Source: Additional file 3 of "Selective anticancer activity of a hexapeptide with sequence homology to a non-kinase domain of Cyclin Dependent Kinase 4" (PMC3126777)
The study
The authors made small peptides containing a six-amino-acid sequence, PRGPRP, found in an external loop of the cell cycle kinase Cdk4. They add them to cultured human cancer cell lines and non-cancer cells and examine the cells' shape, growth and viability.

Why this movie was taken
It is one of four companion time-lapse movies: H460 human lung cancer cells with and without the peptide THR53, and MRC5-hTERT cells with (this movie) and without it. MRC5-hTERT are normal human fibroblasts immortalised with hTERT. Here they grow in Ham's F12 medium + 10% FCS with 200 µM THR53, a cyclic peptide carrying PRGPRP. Single panel, greyscale transmitted-light-type images; no fluorescent marker is mentioned. Magnification ×40, no scale bar. One frame every 20 min, played at 7 frames per second; the printed clock runs from 30 hr to 95 hr, probably counted from peptide addition, though this is not stated. The frames carry no treatment label; identification rests on file number and caption.

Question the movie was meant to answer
How do the shape, division and survival of these fibroblasts behave over time in the presence of THR53?

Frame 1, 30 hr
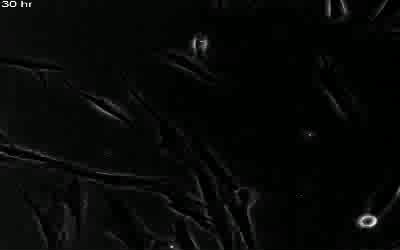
These MRC5-hTERT fibroblasts are still attached and polarised at 30 hr, probably counted from THR53 addition. Most are long, thin spindles, and neighbours run roughly parallel in a loose bundle beside open substrate. Keeping that shape takes integrin adhesions and tensioned actin cables, so these cells have not collapsed. Telomerase spares them replicative senescence, and lines immortalised this way generally keep normal Rb and p53 checkpoints.

In normal cells, growth factors in serum induce cyclin D, which activates Cdk4. The kinase then phosphorylates Rb, releasing E2F to drive entry into S phase. THR53 need not act as a kinase inhibitor, however: the PRGPRP loop lies outside the kinase region, is absent from Cdk2 and Cdk6, and seems free of Cdk4's known partners (PMC10432422). It might compete for an unknown partner; the image cannot show its target or whether it enters cells. The experiment asks whether normal cells exposed to it keep their shape, divide and survive.

One cell next to a thin process is a compact, strongly refractile ring. A fibroblast rounds up like this when it releases its adhesions for mitosis, but also when it detaches or dies. Respreading as two daughters would show division, while blebbing or persistent rounding would favour death. A dimmer body beside a spindle cell shows paired bright edges, more like a short, thick cell or process than a sphere. Without an untreated field here, nothing can yet be credited to the peptide.

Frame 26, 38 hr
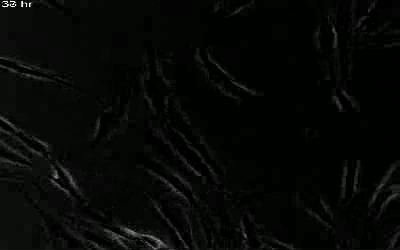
The fibroblasts are dividing, and rounding is brief and reversible. The clearest case comes at 37 hr beside the central bundle: a spindle thickens, shortens into an oval, becomes two abutting bodies about 20 minutes later, and flattens into narrow, end-to-end profiles by 38 hr. That is cytokinesis followed by respreading along the old cell axis.

Other cells probably do the same. The ring-like cell noted at 30 hr turns lumpy within about 20 minutes and flattens by 31 hr. A new sphere next to the bundle at 31 hr becomes an irregular, elongated mass and then two bright, parallel spindles within about 40 minutes. A cell at the left edge at 33 hr stays compact for nearly two hours before spreading, and a fourth rounds at the top edge, partly out of view. Quick recovery favours mitosis over death, although paired bright edges can outline one cell, so two daughters are not resolved in every case. The dimmer body beside the spindle cell never rounds and merges into a single spindle.

In mitosis, cells weaken focal adhesions and build a stiff actomyosin cortex, then re-form adhesions on exit. If the clock starts at peptide addition and the cycle takes about a day, these cells probably passed the Cdk4–Rb step with THR53 present. The bundle also shifts and fans out, so motility persists.

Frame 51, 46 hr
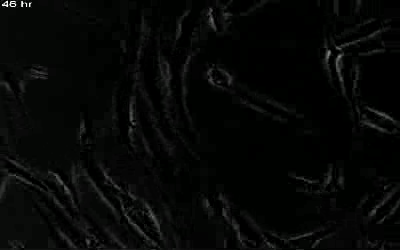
Division continues in the presence of THR53, with fibroblasts entering mitosis one at a time. The most complete case is beside the lower-left spindles. One cell rounds into a sphere late in the 39th hour on the clock and is two-lobed about 20 minutes later; its halves draw apart over the next two hours. By 42–43 hr one daughter stays compact above while the other stretches toward the bundle, and by 46 hr the upper one has also become a thin spindle. Its neighbours leave enough open ground for both daughters to be followed with fair confidence.

A sphere near the upper-right edge at 43–44 hr opens within about one frame into two slender, diverging profiles. A refractile oval on open ground at lower right at 45 hr becomes two unequal-looking bodies about 20 minutes later, then thin, flattened profiles by 46 hr. Both fit cytokinesis and respreading. Such scattered timing suggests an unsynchronised population, with no sign here of a common arrest.

A lone spindle to the right of the bundle behaves differently: from about 42 hr it keeps a swollen, only moderately refractile end and a long tail. Its adhesions probably still hold, so asymmetric retraction or stalled migration seems likelier than mitosis. A bulky body at the top edge also lasts for hours and remains ambiguous. The bundle continues to rearrange, so the fibroblasts remain motile.

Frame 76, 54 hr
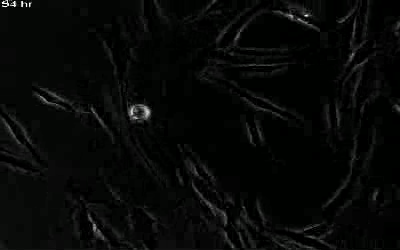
The fibroblasts most likely keep cycling: rounding still comes one or two cells at a time and reverses quickly. A refractile sphere at the upper end of the lower-central spindles at 50 hr becomes a bright, lobed mass about 20 minutes later, turns lumpy, and has given way to narrow, elongated cells by 52 hr. A second sphere at lower right, from 51 hr, turns lumpy and flattens into low profiles by 53 hr. Both fit late mitosis with cortical blebbing and re-formed adhesions, though daughters cannot be counted. A third cell rounds briefly at the right edge at 53 hr, mostly out of view. At 54 hr a new sphere sits beside the thinning central bundle, where a spindle had thickened at 53 hr; its fate is open.

If the clock starts at peptide addition, some of these cells have probably completed G1 with THR53 present. That argues against a complete G1 block, but not against slowing. It says little about Cdk4 itself, because losing Cdk4 alone did not significantly reduce proliferation in knockout mice (PMC1524953).

The lone cell's swollen end persists to 51 hr as a dim ring that keeps its tail, then flattens within about one frame, supporting stalled spreading over mitosis or death. Meanwhile the bundle disperses as its cells migrate.

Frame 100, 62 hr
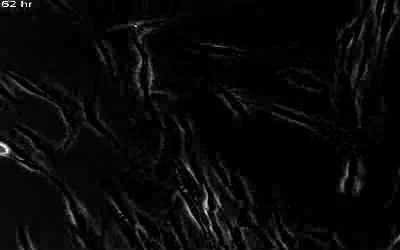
Mitosis continues among the fibroblasts, with three divisions whose two bodies can be seen. The sphere left open at 54 hr becomes two abutting bodies about 20 minutes later and flattens by 56 hr, so it was dividing, not dying. At 57 hr a thickened spindle in the upper-right group also becomes two abutting refractile bodies, and bright, narrow spindles diverge there by 58 hr. Beside the lower-central bundle, a smooth sphere at 58 hr splits into two bodies at 59 hr, turns irregular, and is replaced by spindles by 60 hr. The sequence from smooth sphere to paired bodies to flattened profiles takes about one to two hours, as expected of metaphase, cytokinesis and re-adhesion. A cell at the upper-left corner brightens and shortens at 61 hr, mostly out of view, and the rounded body at the left edge at 62 hr is unresolved.

The lower-central cells now form a denser, nearly parallel array, probably through division, migration and contact-guided alignment; cells crossing the field edge make counts unreliable as growth rates. On the right, a long process loses its apparent link to the lower cells by 58 hr and keeps a swollen end. It has probably released adhesions there and is retracting or stalled, without whole-cell rounding. Widespread death or flattening into senescent-like shapes is not evident.

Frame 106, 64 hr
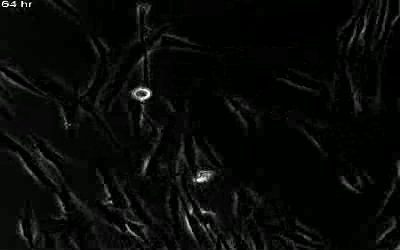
At least one more fibroblast probably completes mitosis here, and two others round up. The left-edge body left open at 62 hr flattens by 63 hr among elongated cells, favouring mitotic exit over death, though its daughters are not resolved.

In the lower-central array, a spindle thickens, becomes a refractile sphere at 63 hr, then turns lumpy and elongated by 64 hr. Cortical blebbing during anaphase and cytokinesis could do this, but so could apoptosis; without a clear furrow or respreading daughters, its fate is open.

The upper-central spindle gathers its body and rounds abruptly around 64 hr, within about one 20-minute frame. Thin processes still run above and below it, probably tethers or retraction fibres left as adhesions weaken and the actomyosin cortex contracts. In other cells such fibres can orient the spindle and guide respreading.

The swollen end on the right fades and flattens without rounding, consistent with stalled spreading rather than death.

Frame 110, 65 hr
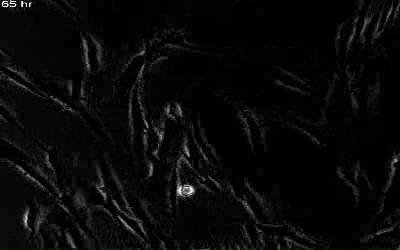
The upper-central fibroblast most likely completes cytokinesis. Its single sphere becomes two abutting bodies aligned with the processes left when it rounded, and within about 20 minutes more, narrow spindles have replaced them along that axis. In other cells, retraction fibres orient the spindle and guide daughters back over the mother's footprint (PMC7614879); that fits here, though nearby cells prevent tracing both daughters. Some fibroblasts therefore still divide at 65 hr, without the full G1 arrest that drugs blocking Cdk4/6 kinase activity impose (PMC8922273). Division alone does not prove Cdk4 is untouched, since mouse cells lacking both Cdk4 and Cdk6 can still cycle, apparently using Cdk2 (PMC1524953).

The lumpy cell left open at 64 hr dims and flattens among elongated profiles, favouring mitotic exit over apoptosis.

The lower-central array comes apart. Its lower ends bunch up, then separate abruptly: one rounded body moves to the field edge and disappears, while the others shorten upward, exposing bare substrate. Adhesion failure under actomyosin tension could cause such recoil. One shortened end thickens into a refractile sphere by 65 hr; mitotic rounding, detachment and early death all remain possible.

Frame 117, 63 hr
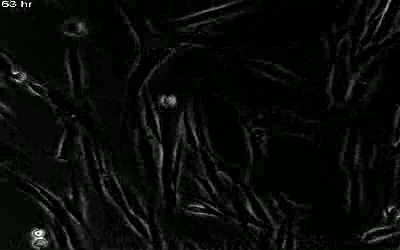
Fibroblasts are clearly still dividing at about 68 hr (the last clock digit looks like a 3, but it follows 67 hr). The lower-central sphere left open at 65 hr lengthens, becomes two-lobed within about 40 minutes, then flattens into narrow, elongated profiles. This strongly favours anaphase and cytokinesis over death, with its lumpy phase probably reflecting cortical blebbing.

At lower left, a partly contracted cell rounds fully by 67 hr, then becomes two abutting bodies by 68 hr, one of the clearest cytokinesis events so far. Near the left edge, paired refractile bodies separate along a spindle's axis and begin elongating, a probable third division. These cells therefore still assemble working spindles and contractile rings in THR53, although without the untreated movie, slowing cannot be excluded.

Two bodies remain unresolved. Below the upper-central arch, a swollen end loses its visible stalk and compacts; at upper left, a cell shortens into a dim ring. Neither divides, so adhesion loss, early mitosis or damage remain possible.

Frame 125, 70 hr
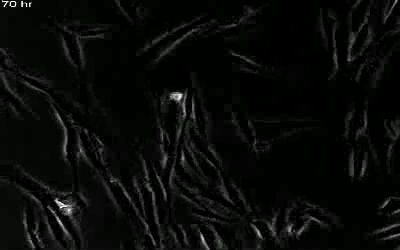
The lower-left fibroblasts complete the division seen at about 68 hr. Their two abutting bodies lose refractility within about an hour, and narrow, parallel spindles occupy the site late in the 69th hour, as expected when daughters rebuild integrin adhesions and actin cables. The left-edge pair also separates and flattens along its original axis, with both daughters traceable there.

The dim ring at upper left flattens by 69 hr over the tip of the spindle below it, and by 70 hr a slender profile extends sideways from that point. The simplest reading is that the ring was a second cell, temporarily retracted, that has re-formed adhesions and is protruding in a new direction; death is unlikely.

The compact body below the former arch is different. It stays refractile for more than two hours, longer than the clear mitotic roundings here, becoming ring-like, then oval, then drawn toward a neighbouring spindle. The arched process beside it withdraws meanwhile. Slow respreading, delayed mitosis or damage all remain possible.

At lower left, another cell contracts abruptly into a bright, irregular mass at 70 hr; early mitotic rounding or adhesion loss could explain it.

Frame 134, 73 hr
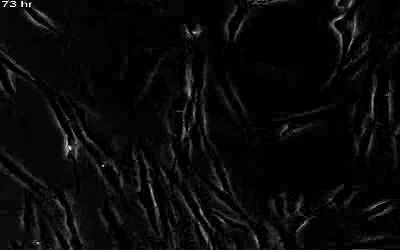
Migration and recovery dominate this interval, with no convincing new mitosis. The long-lived compact body flattens by 71 hr. Elongated profiles then push upward from its site, reaching a bright, ruffle-like tip by 73 hr. Renewed actin protrusion and adhesion would explain this, arguing against lasting damage; paired edges alone cannot establish two daughters.

The irregular lower-left mass also respreads, starting within about 20 minutes, without two bodies appearing. Transient adhesion loss and contraction now seem likelier than mitosis. On the right, a pointed rear corner holds its place for hours, then recoils within about one frame, probably as its adhesions fail under actomyosin tension.

At upper left, the cell that stretched sideways parts from the spindle's tip at 71 hr and leaves through the top edge, while the spindle shortens and shifts away. The two move apart soon after touching, so that contact was temporary.

One left spindle's lower end swells and brightens, its fate open. In a small unsynchronised population, a three-hour lull does not indicate arrest.

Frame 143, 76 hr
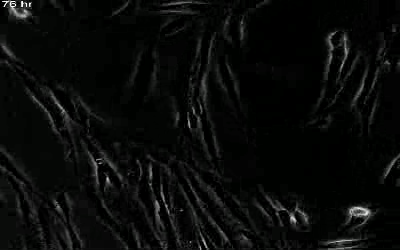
Mitosis resumes, so the earlier lull was not arrest. The upper-left spindle fibroblast is still elongated at 74 hr, rounds by 75 hr, and becomes two abutting bodies about 20 minutes later. The pair dims at the field edge by 76 hr, before respreading can be followed. Going from spindle to two bodies within about an hour points to a working mitotic spindle and contractile ring in THR53.

At lower right, an angular, spread cell rounds into a refractile sphere within about one frame, then lengthens into an oval. Release of adhesions with cortical stiffening, perhaps followed by anaphase, is likely, but no furrow is visible. A neighbouring fan-like end contracts into a bright, irregular mass; retraction or early rounding could explain it.

The left spindle's swollen end dims and flattens without dividing, favouring temporary retraction. The upper-central ruffle fades where the cell reaches neighbours, possibly contact inhibition of protrusion.

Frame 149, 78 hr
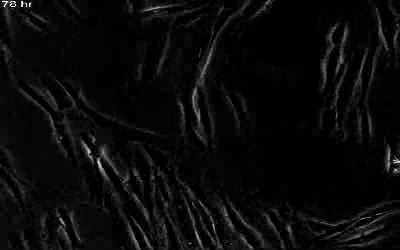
The lower-right fibroblast re-forms its adhesions after a short rounded phase. Its refractile oval becomes a compact mass with processes on both sides, then flattens within about 20 minutes more into long, narrow profiles. This speed and full recovery favour mitotic exit over death, but without a visible furrow or two separate bodies, brief retraction is still possible. At upper left, slender profiles now lie where the dividing pair dimmed, consistent with the daughters respreading.

The neighbouring contracted end also recovers: it protrudes toward the lower-right cells and by 78 hr its edge meets theirs in a continuous curve. Its earlier brightening was therefore probably retraction, not mitosis. Near the left spindles, a branch lengthens across open substrate toward the lower-central array, its smooth concave edge suggesting actomyosin tension between adhesions. Migration and contact formation thus continue in THR53.

At the right edge, a cell contracts into a spiky, refractile mass by 78 hr. Early mitosis, retraction and damage remain possible, since much of it lies outside the field.

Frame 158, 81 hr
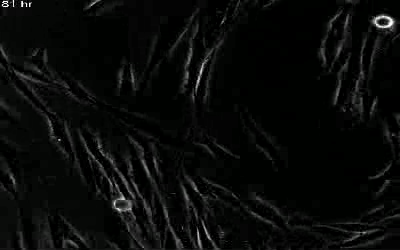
Fibroblasts are most likely still dividing at 79–81 hr. Within the lower-central array, one cell is a refractile sphere at 79 hr and about 20 minutes later has given way to narrow spindles with a couple of small bright spots, which are gone by 80 hr. Mitotic exit fits this better than apoptosis, which should leave persistent fragments, though no furrow is seen and crowding hides the daughters. Just above it, a neighbouring process curls into a bright hook for about an hour and then straightens, probably by retraction and renewed adhesion. Another cell rounds at the lower field edge at the same time, with a tail still attached, and slips out of view.

Near the upper-central spindles, a process parts from a cell at the top around 80 hr and contracts into a short, bright body. It slides away and respreads as one narrow profile within about an hour. Its two bright lines are probably the edges of a single cell, so brief retraction is likelier than division.

Two more cells have just rounded: one at upper right, from a spindle that thickened beforehand, and another in the lower-central array. Their fates are open.

The spiky right-edge mass dims within about 20 minutes, and curved processes extend there by 81 hr, so lasting damage is unlikely. Lower-right cells stretch into a continuous arc. Adhesion and migration thus persist in THR53.

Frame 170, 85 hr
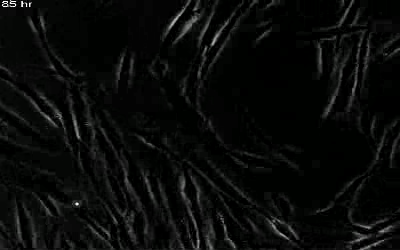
Both fibroblasts left open at 81 hr divide. About 20 minutes later the upper-right sphere has become two adjoining ring-like bodies, a clear sign of cytokinesis, and the lower-central sphere a two-part, lumpy mass, a probable one. By 82 hr the lower-central pair has given way to bright, narrow spindles along the array's axis. By about 83 hr both sites have flattened with no persistent fragments, arguing against death. The upper-right daughters stretch along the axis on which they divided, and a long process from that site then crosses the neighbouring spindles almost at right angles. Division axis, rather than contact guidance, probably set its first direction.

At upper left, one short cell draws up into a compact body around 83 hr, becomes a small ring as it shifts toward the top edge, and stretches out again within about an hour and a half. No second body appears, so brief loss and recovery of adhesion is likelier than division.

Migration remodels the whole group: the upper-central cells bend into a smooth arc, and a right-edge cell extends a long process toward the lower-right cells. Adhesion and protrusion thus persist in THR53, with no cell clearly rounded at 85 hr.

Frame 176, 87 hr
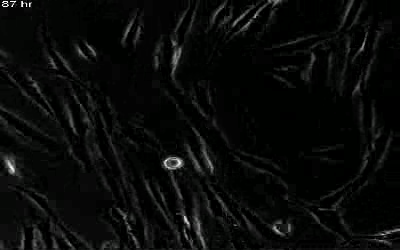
Fibroblasts still divide at 86–87 hr. At the lower right, a spindle thickens, becomes a refractile sphere, and about 20 minutes later is two abutting bodies, a clear sign of cytokinesis. The pair then loses refractility unevenly: only one compact body stays obvious and is dimming by 87 hr, so one daughter has probably respread first. If the clock starts at peptide addition, cells still pass G1 and complete mitosis after more than three days in THR53, though their rate cannot be judged without the control.

At the top of the lower-central array, another cell draws in its edges and rounds within about 20 minutes, remaining a smooth sphere at 87 hr. Mitotic entry is likely, but its fate is open, as is that of a bright body at the left edge.

Elsewhere, the short upper-left cell's lower end brightens and recoils upward, probably as rear adhesions release under actomyosin tension. The upper-central arc also comes apart, its outer cells withdrawing toward the top edge, so these cell contacts remain temporary.

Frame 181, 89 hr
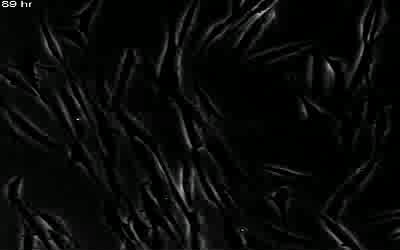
The fibroblast left open at 87 hr divides. Its smooth sphere becomes two abutting bodies within about 20 minutes, one of them lumpy, as cortical blebbing late in cytokinesis could produce. The pair then shortens into an irregular, refractile mass before flattening into narrow profiles along the array by 89 hr. This favours daughters re-forming adhesions under contact guidance over apoptosis, though crowding hides their separate fates. The remaining compact daughter at lower right also dims and spreads into a small, angular cell, supporting successful mitotic exit.

The left-edge body lengthens, compacts again for about 40 minutes, then flattens; retraction or division are both possible, but lasting damage is unlikely. At the top edge, a rounded end slides into view along its neighbours and is already dimming.

The upper-left short cells change outline, one extending angular processes, while at upper right a spread cell's long edge withdraws. Outlines across the field update together in the last step, probably because the compressed video refreshes there, so these changes cannot be timed as sudden recoil. Division and motility nevertheless persist in THR53.

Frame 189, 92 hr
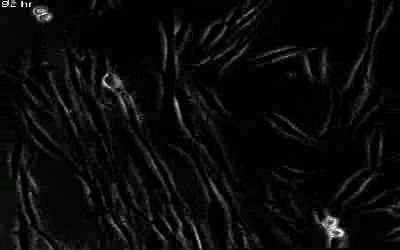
Two fibroblasts divide almost together at 91–92 hr, the clearest near-simultaneous pair so far. At upper left, a spindle still elongated early in the 91st hour becomes a refractile sphere, then two abutting bodies by 92 hr. The lower-right cell thickens and brightens first, rounds, and likewise becomes two bodies, with processes still attached beside it. Mitotic rounding and contractile-ring function thus remain intact in THR53. Coinciding divisions could be chance, and whether these daughters respread is not yet seen. A further cell, near the lower field edge below the left array, rounds at 91 hr, turns irregular about 20 minutes later, and is replaced by narrow profiles by 92 hr; mitosis is likely, but no furrow is visible.

Another cell, at the upper end of the left array, contracts into an irregular mass and then a ring with a smaller lump beside it. Early mitosis, blebbing or damage remain possible.

On the right, the small angular end left after the long edge withdrew extends a long process across open substrate, so actin protrusion follows retraction. The small lower-right daughter flattens further, supporting recovery after division.

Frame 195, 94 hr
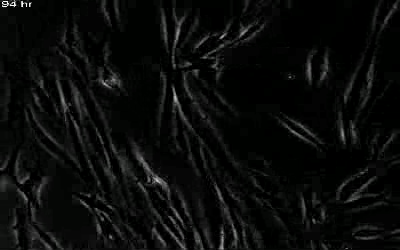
The lower-right fibroblasts complete their division: the two bodies lose refractility within about 40 minutes, and short, narrow profiles lie there by 93 hr, consistent with rebuilt adhesions. The upper-left pair disappears within one frame near the field edge, so its daughters cannot be followed.

At the left edge, another cell rounds within about 40 minutes, becomes lumpy and two-part, then flattens into angular, branching profiles by 94 hr. Mitosis is likely, although brief retraction remains possible without a clear furrow.

The ringed cell at the left array separates from the spindle below, whose freed end recoils down the array, contracts into an irregular mass, then re-elongates. Adhesion loss under actomyosin tension, followed by renewed adhesion, would explain this. The ring itself stays compact for over an hour and a half, longer than the clear mitotic roundings, before dimming into an irregular, flatter body. Slow respreading seems likelier than death, but its fate is open.

Near the top, the crossing process shortens into a neighbouring fan of cells, so motility continues in THR53.

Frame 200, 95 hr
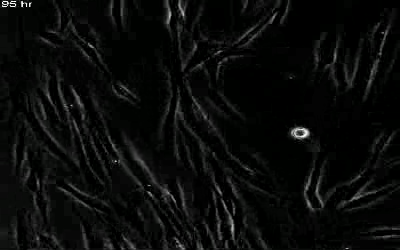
At least one fibroblast is still rounding up as the movie ends. On the right, the isolated spindle shortens and thickens at its middle over about an hour, then within one frame becomes a refractile sphere with a thin tail. The sphere then shifts slightly along the tail, which fades, as expected when a retraction fibre shortens or lets go. Mitotic entry is likely, but no division is recorded, so detachment remains possible.

The ringed cell left open at 94 hr flattens within about 20 minutes, and narrow, elongated profiles replace it. This argues against death; whether it divided is unclear.

The long upper-right process recoils in one step, probably after adhesion failure. Below it, a cell at the recent lower-right division site, perhaps a daughter, extends upward into the opened space.

Over the whole movie, fibroblasts repeatedly divide, respread and migrate in THR53, without evident widespread death. Subtler slowing or partial toxicity can be judged only against the untreated movie.

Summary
These hTERT-immortalised fibroblasts hold a polarised spindle shape through integrin adhesions and tensioned actin, and release it briefly to divide. Serum normally drives cyclin D–Cdk4 to phosphorylate Rb and permit S phase; on entering mitosis, cells loosen adhesions and stiffen their actomyosin cortex. From 30 to 95 hr in THR53, cells repeatedly rounded, one or two at a time, usually respreading within one to two hours. Two abutting bodies, the best evidence of cytokinesis, appeared throughout: at about 37, 40, 45, 55, 57, 59, 65, 67–68, 75, 82, 87, 88 and 92 hr. Several other roundings were probably mitotic, but crowding or the field edge hid the daughters. A lull at 70–73 hr was followed by new divisions. Between divisions, cells protruded, recoiled when adhesions apparently failed, and exchanged neighbours. The loose bundle of 30 hr gave way to denser groups by 87–95 hr, through division, migration and probably contact guidance. At 95 hr one cell had just rounded, its fate unrecorded.

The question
Largely answered for shape, division and gross survival. In THR53 these fibroblasts keep their spindle shape, migrate and divide from the first hours shown up to about 92 hr; the pairs at 40 hr on open ground and at 67–69 hr near the left edge, with daughters seen separating and spreading, are among the most complete examples. No cell visibly fragmented, and most rounded cells that stayed in view respread. This argues against complete arrest or widespread death. The untreated movie, with the same 30–95 hr clock, shows the same cycle of rounding, paired bodies and respreading in a field that also fills up. Strongly refractile rounding lasted a median of about 80 minutes in both movies, but cell size in the image, density and contrast differ, so division rates cannot be compared. H460 cells in THR53 look very different: by 95 hr most are compact, granular and nearly motionless. Selectivity is thus supported by eye, not measured. Slowing or loss of a minority needs matched counts, a viability marker and evidence of peptide uptake. The first 30 hours are also missing.

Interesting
First, the cell rounding at 64 hr kept processes above and below it and divided along that axis at 65 hr. Retraction fibres may orient the spindle, as in other cultured cells (PMC7614879). Confidence is moderate, from one clear case; micropatterned adhesion with labelled tubulin, or laser-cutting the fibres, would test it.

Second, two compact cells stayed rounded unusually long, around 67–70 and 92–94 hr, then flattened. This could be delayed mitosis, weak adhesion or recoverable damage. Untreated cells also include roundings of about three hours, so the peptide need not be involved. Confidence in the duration is fair, in the cause low. Compare rounding times in matched fields, using histone–GFP and a death dye.

Third, the area occupied by cells roughly doubled, while local alignment rose only modestly (about 0.58 to 0.67 on a scale from 0 to 1), and some cells crossed neighbours. Crowding and contact guidance may strengthen order that dividing cells then rejoin. Confidence in the alignment change is low to moderate, in the mechanism low. Measure orientation against density in both conditions, and perturb N-cadherin or myosin II.

